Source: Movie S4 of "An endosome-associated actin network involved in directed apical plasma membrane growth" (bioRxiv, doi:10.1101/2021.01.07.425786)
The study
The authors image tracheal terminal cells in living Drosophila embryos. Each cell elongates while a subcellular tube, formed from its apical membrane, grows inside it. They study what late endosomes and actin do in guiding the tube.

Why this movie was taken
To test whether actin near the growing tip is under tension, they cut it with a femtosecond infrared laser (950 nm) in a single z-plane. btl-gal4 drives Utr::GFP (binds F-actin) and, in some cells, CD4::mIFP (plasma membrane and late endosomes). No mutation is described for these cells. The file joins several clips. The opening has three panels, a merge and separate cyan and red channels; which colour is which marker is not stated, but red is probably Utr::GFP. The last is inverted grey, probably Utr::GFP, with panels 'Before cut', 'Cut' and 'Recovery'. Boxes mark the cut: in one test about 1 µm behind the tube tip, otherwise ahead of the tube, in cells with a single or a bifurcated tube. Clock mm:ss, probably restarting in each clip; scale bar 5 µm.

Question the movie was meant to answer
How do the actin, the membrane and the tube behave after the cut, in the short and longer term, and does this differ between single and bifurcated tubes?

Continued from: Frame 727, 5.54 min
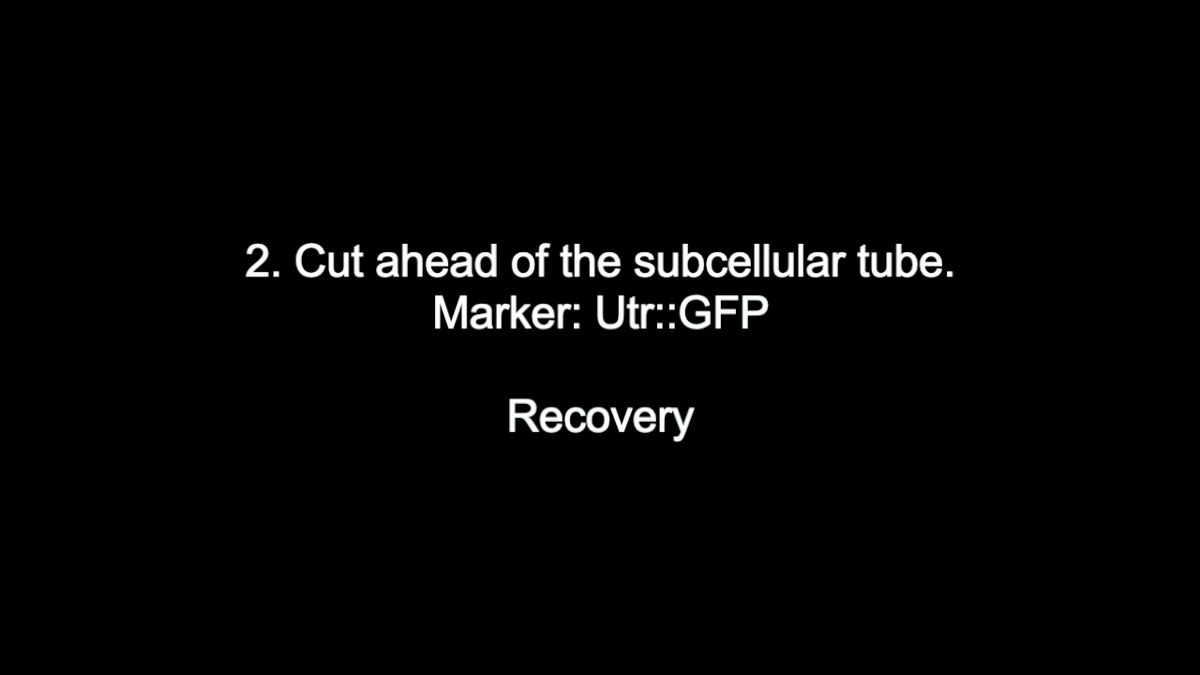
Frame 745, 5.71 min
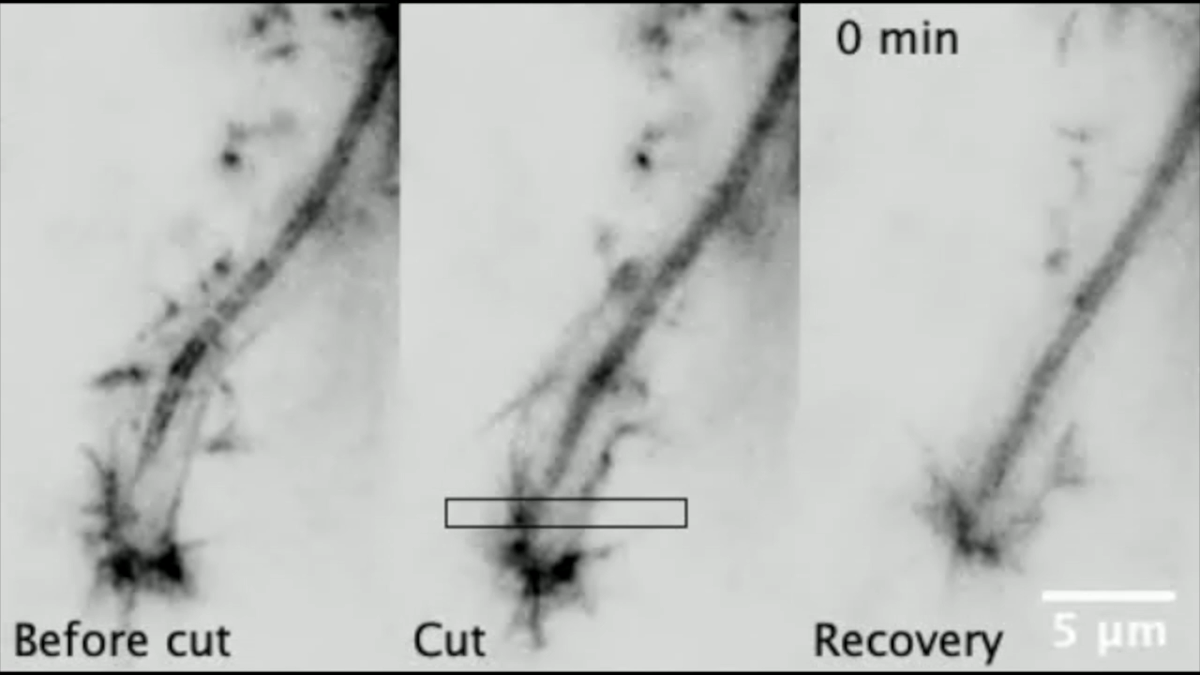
The second cell enters the recovery clip with its tube intact and its F-actin-coated end close to the cell's protrusive front, so losing the actin ahead has not made the tube collapse or withdraw. At 0 min about 2 µm separates the tube end from the tip F-actin, against 3 to 4 µm before and at the cut. The tip foci seem to sit nearer the cell body while the tube end is level or slightly further forward, so tip retraction or remodelling probably closes as much of the gap as tube growth does.

The tube is now straight, so the slight bend at 2:48 did not last. Straightening alone could carry its end forward without new apical membrane. The front keeps short filopodia, but its F-actin is weaker and the long flank strands are mostly gone, through incomplete repair, bleaching or a different focal plane. The clock has restarted, so the delay since the cut is unknown, and this single time point cannot show whether guidance has resumed.

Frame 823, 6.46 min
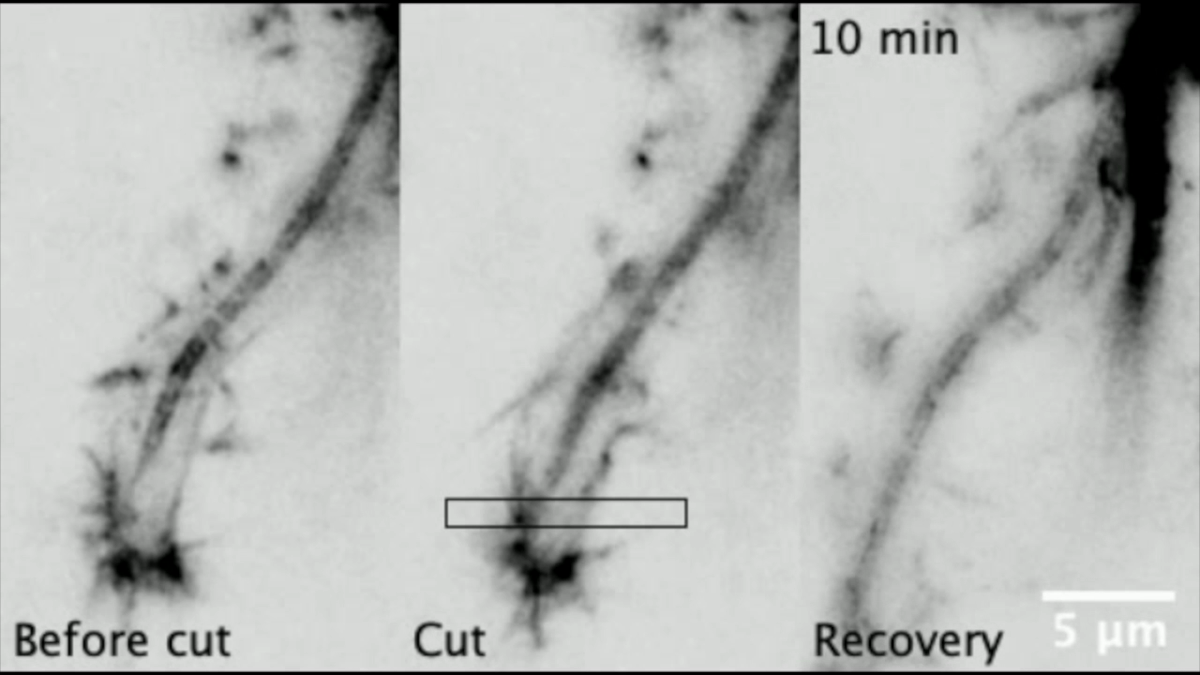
The terminal cell appears to resume elongating with its tube following, so losing the actin ahead does not permanently stop growth. At 1 to 2 min the tube end has hardly moved, but flank F-actin strands and filopodia are visible again; their weakness at 0 min was therefore not lasting repair failure. By 3 min an F-actin-rich front stands about 4 µm ahead of the tube end, with thin strands between them. By 6 min the coated tube fills most of that space and tapers into the front, and by 10 min it runs to the edge of view.

Tip-first, tube-second order fits a rebuilt guiding link, although no dense connecting strand is resolved. A strongly labelled proximal structure, probably neighbouring trachea, enters view from 3 to 5 min, so tissue or field movement contributes. The tube distal to it looks about 3 µm longer at 6 min than at 5 min, far too fast for ordinary growth: an uncut control cell from the same study lengthens beyond its side branch by only about 2 µm in 10 min. Part of the apparent advance is therefore probably field movement, focus or re-coating of tube already there. The bend at 8 min softens by 10 min, so it may reflect changing tissue constraints rather than misguidance. The tip has left view, leaving its final link to the tube unknown.

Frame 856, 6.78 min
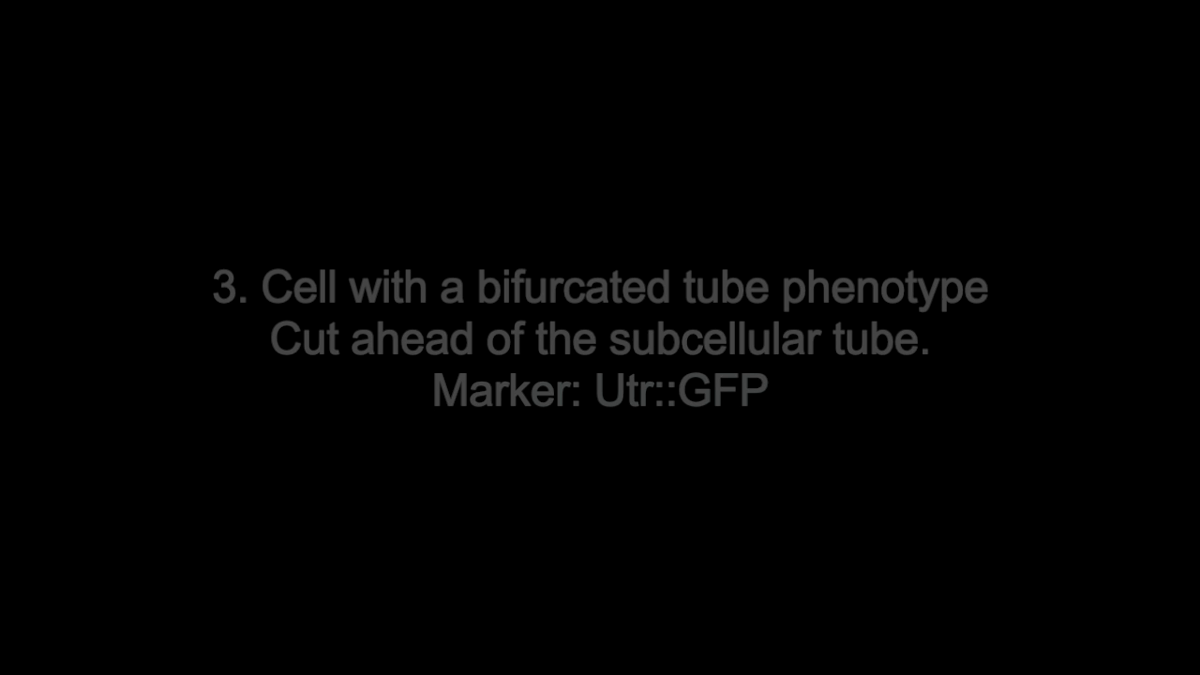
The second cell shows nothing new before its clip ends at 10 min: its actin-coated tube still reaches the edge of view, with the tip beyond. Its record therefore closes with a cut that removed F-actin ahead of the tube, only slight recoil, and apparent resumption of elongation within minutes, but with the final link between tube and tip unseen.

The next cell has a bifurcated tube and is also cut ahead of it, with Utr::GFP alone. The title leaves unclear whether the tube was already split or splits after the cut; the frame before the cut should settle this. A terminal-cell tube normally follows one leading tip, but an uncut control cell from the same study also forms a side branch, with a CD4::mIFP punctum near its end, so a second branch may have its own leading endosome and actin rather than weakened guidance. If each branch is pulled by its own actin, cutting should make the ends recoil or diverge. If actin mainly steers, one branch may stall or be lost while the other keeps growing.

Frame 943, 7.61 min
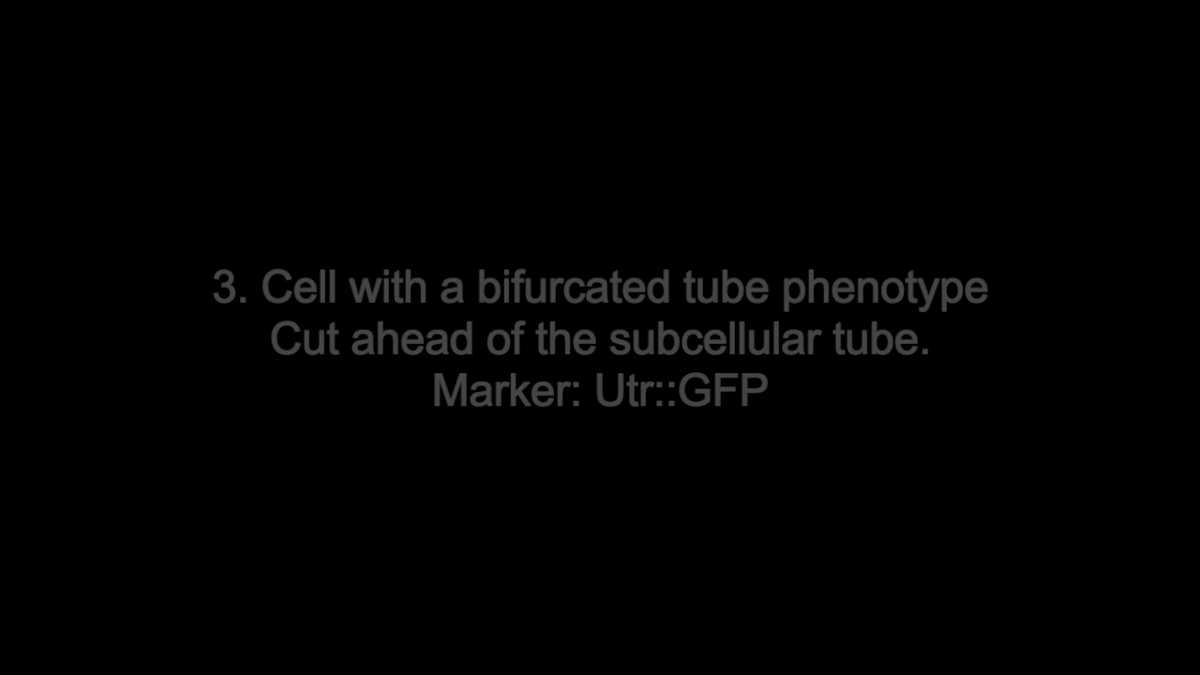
No cell is shown in this interval, only the title for the bifurcated-tube cell, so there is still no evidence about how its two tube ends, or the actin ahead of them, respond to a cut. Because the title describes the cell itself as having a bifurcated tube, the split probably existed before the cut rather than resulting from it, but only the frame before the cut can confirm this. If so, this cell tests whether an already divided tube behaves differently from the single tube of the second cell, which recoiled at most slightly and later appeared to resume elongating. With Utr::GFP alone, each branch will again be seen only through its actin coat, so a branch that loses its coat could be mistaken for one that retracts.

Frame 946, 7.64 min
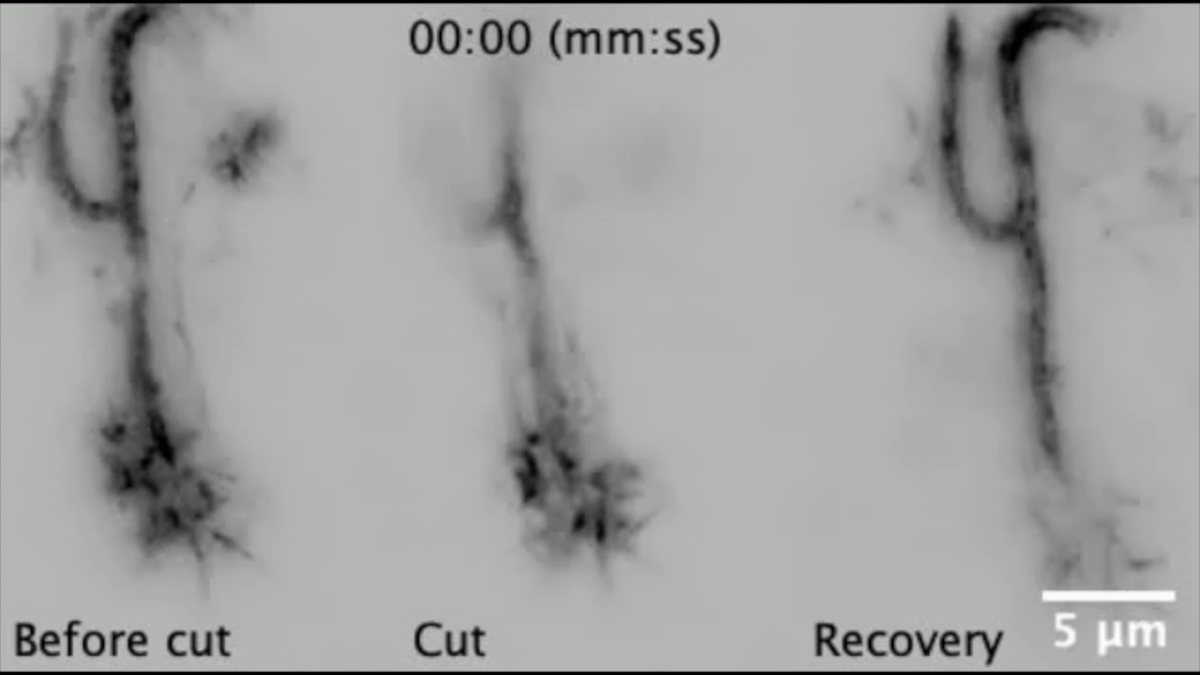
This third terminal cell already carries a split tube before the cut, so the laser did not cause the bifurcation. One F-actin-coated branch makes a U-turn toward the cell body, while the other heads to the tip. The returning branch is not directed by the main front; it may follow a leading end of its own, as a side branch in an uncut control cell from the same study carries a CD4::mIFP punctum near its end. Which arm is proximal is inferred.

Past the branch point the dense coat fades after about 1.5 µm. A smoother, tapering F-actin strand then runs about 5 µm into a front rich in foci and filopodia. It could be a guiding actin bundle or a thin or out-of-focus tube. At 00:00 the strand looks frayed but still reaches the front, with no target box, so no cut response can be scored. The single cut plane probably misses most of the returning branch.

In the recovery panel both branches persist. The forward one is evenly coated for about 9 µm beyond the fork. Before the cut, coat, strand and a thick bar entering the front already spanned a similar distance, so the tube need not have lengthened. Tip F-actin is much weaker.

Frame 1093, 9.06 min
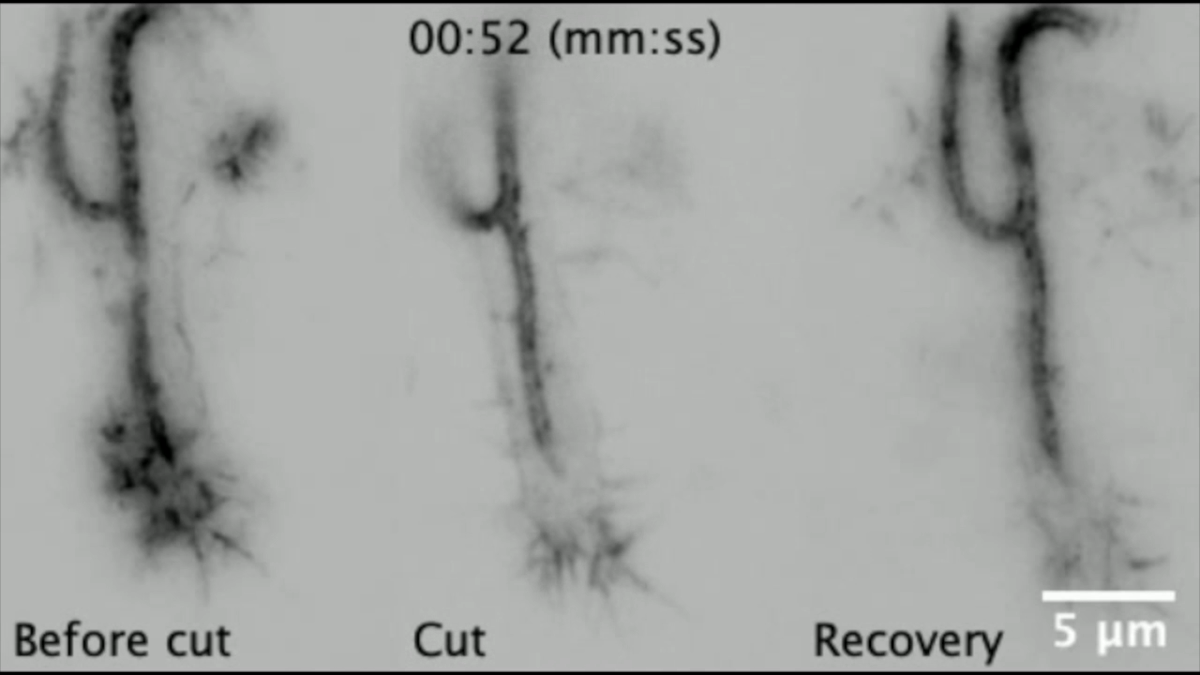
Cutting the actin at the front of the bifurcated cell makes the cut edges part slightly, so that actin carries some tension but does not strongly pull the forward tube. The box crosses the dense tip foci, and by 00:10 Utr::GFP is lost from a band somewhat wider than it. The remaining tip actin shifts forward and the tube-side edge back, each by roughly 0.3 µm by 00:17, while the fork stays put. Bleaching or spreading damage probably explains the rest of the widening. The separation is too close to that of the single-tube cell to rank the two.

By 00:30 thin flank F-actin spans the gap again, and by 00:52 filopodia radiate from a weaker front, so local polymerisation has probably resumed, although the gap is still far dimmer than before. From 00:26 the forward tube shows two parallel coated walls to about the cut edge, then a fine taper toward the tip. This appears in a single step together with a sharper fork, so the focal plane moved; the tube did not grow several micrometres in seconds. The strand left ambiguous before was therefore probably already tube.

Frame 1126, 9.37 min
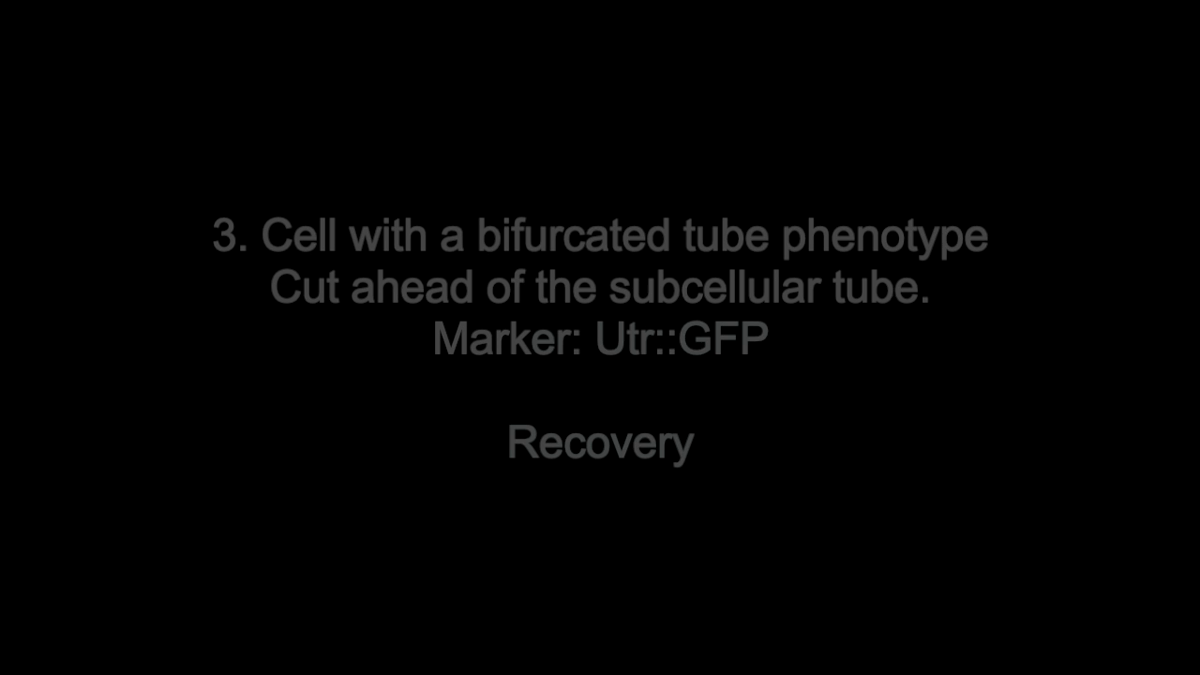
The third cell shows nothing new before its cut clip ends at 00:52: the forward tube has shown only slight recoil, the fork is still in place, and sparse filopodia project from a weakened front. The recovery clip's title comes next, with no cell in view.

The forward branch is coated for about 9 µm beyond the fork at 00:52, matching the recovery panel, so that panel gives no sign of lengthening since the cut.

The title calls the split a "phenotype", which could mean a guidance abnormality that preceded the cut, although uncut control cells can also form side branches. The clip should show whether the forward branch resumes following the tip, as the single tube did, and whether the returning branch, probably outside the cut, behaves independently. Utr::GFP alone cannot show whether late endosomes accompany either branch.

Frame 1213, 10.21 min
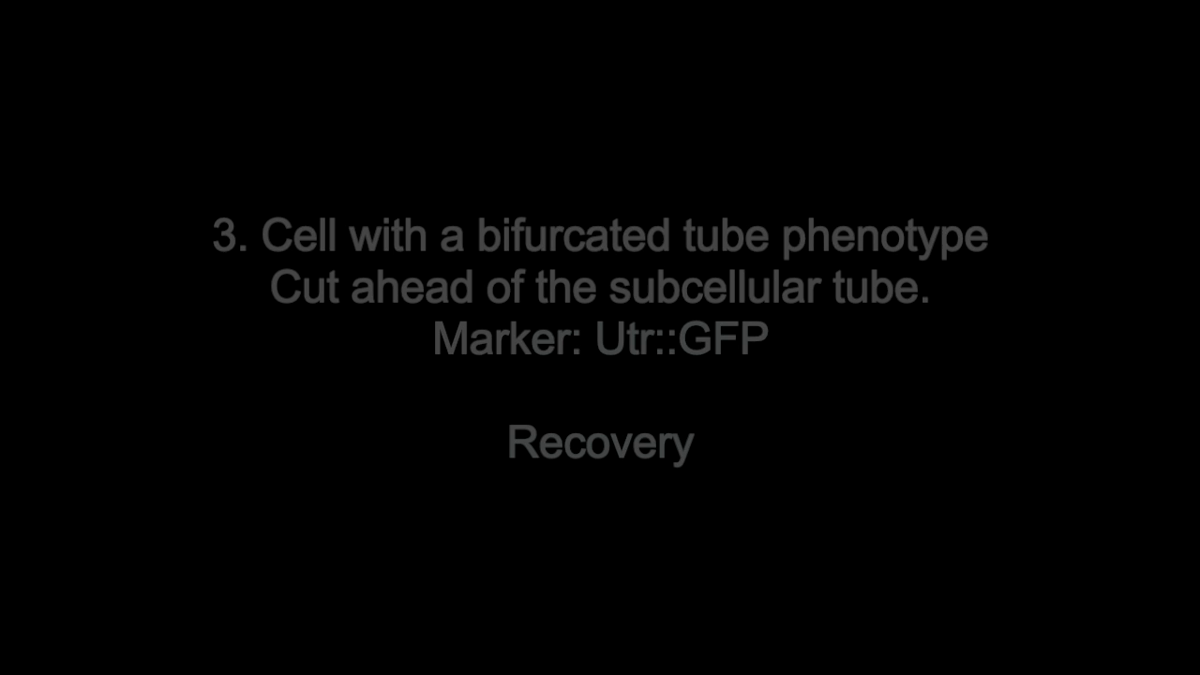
No cell is shown in this interval, only the title of the third cell's recovery clip, so nothing new is known about how its forked tube or tip actin responds to the cut. The cell was last seen at 00:52 with both tube branches in place, F-actin again spanning the cut along the flanks, and sparse filopodia at a weakened front.

Whether that reassembled actin can still guide the forward branch remains untested. In the second cell the tip moved first and the single tube followed within minutes; the same order here would suggest that the forward branch still responds to the tip despite the fork. Because the fork preceded the cut, its mere persistence would not be an effect of the laser, whereas a new change in either branch's length or direction could be.

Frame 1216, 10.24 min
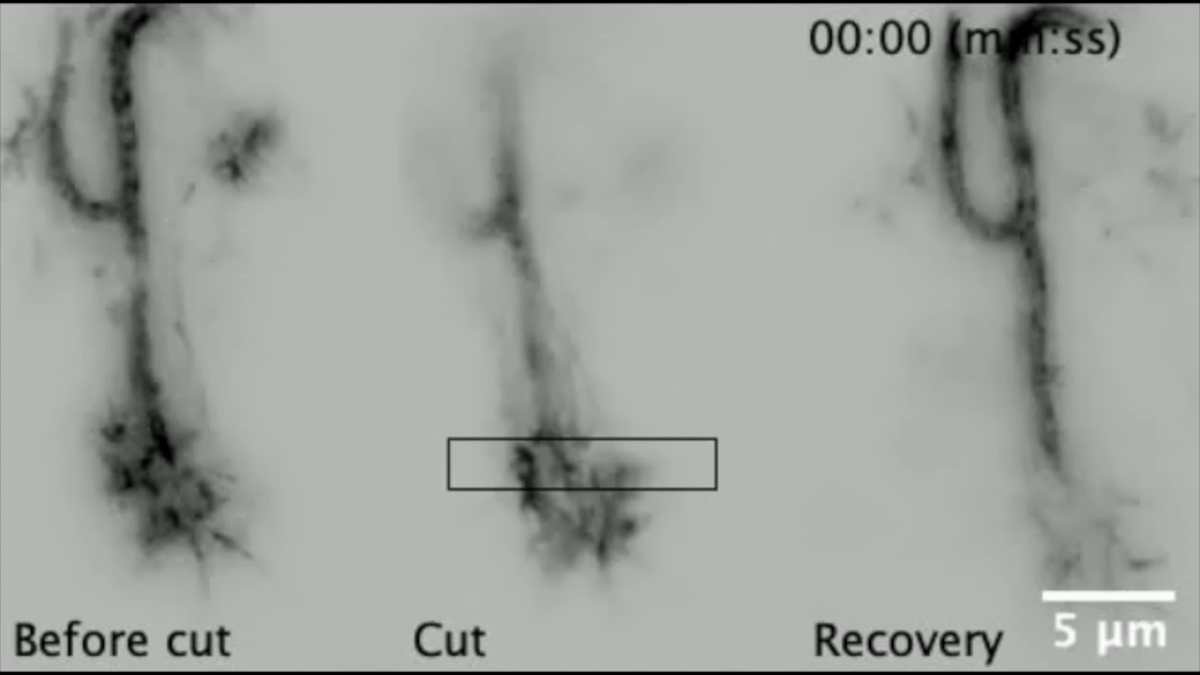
The third cell enters recovery with both tube branches intact, so losing the front actin has made neither collapse nor withdraw. At 00:00 the forward branch still reaches about 9 to 10 µm beyond the fork, essentially where it ended at 00:52, and the returning branch keeps its U-turn and even actin coat. The cell's front also lies roughly 13 µm from the fork, much as before the cut, so it has neither clearly retracted nor advanced.

F-actin at the front has changed instead: sparse, weak filaments and a few filopodia replace the dense foci, including a short, thick bar that continued the tube's line into the front before cutting. The bar overlapped the target level and could have been a tube-to-tip link, but bleaching or focus may explain its absence. The tube now tapers into the weak front without a dense connection. With the post-cut delay unstated, this start point cannot show whether growth resumes.

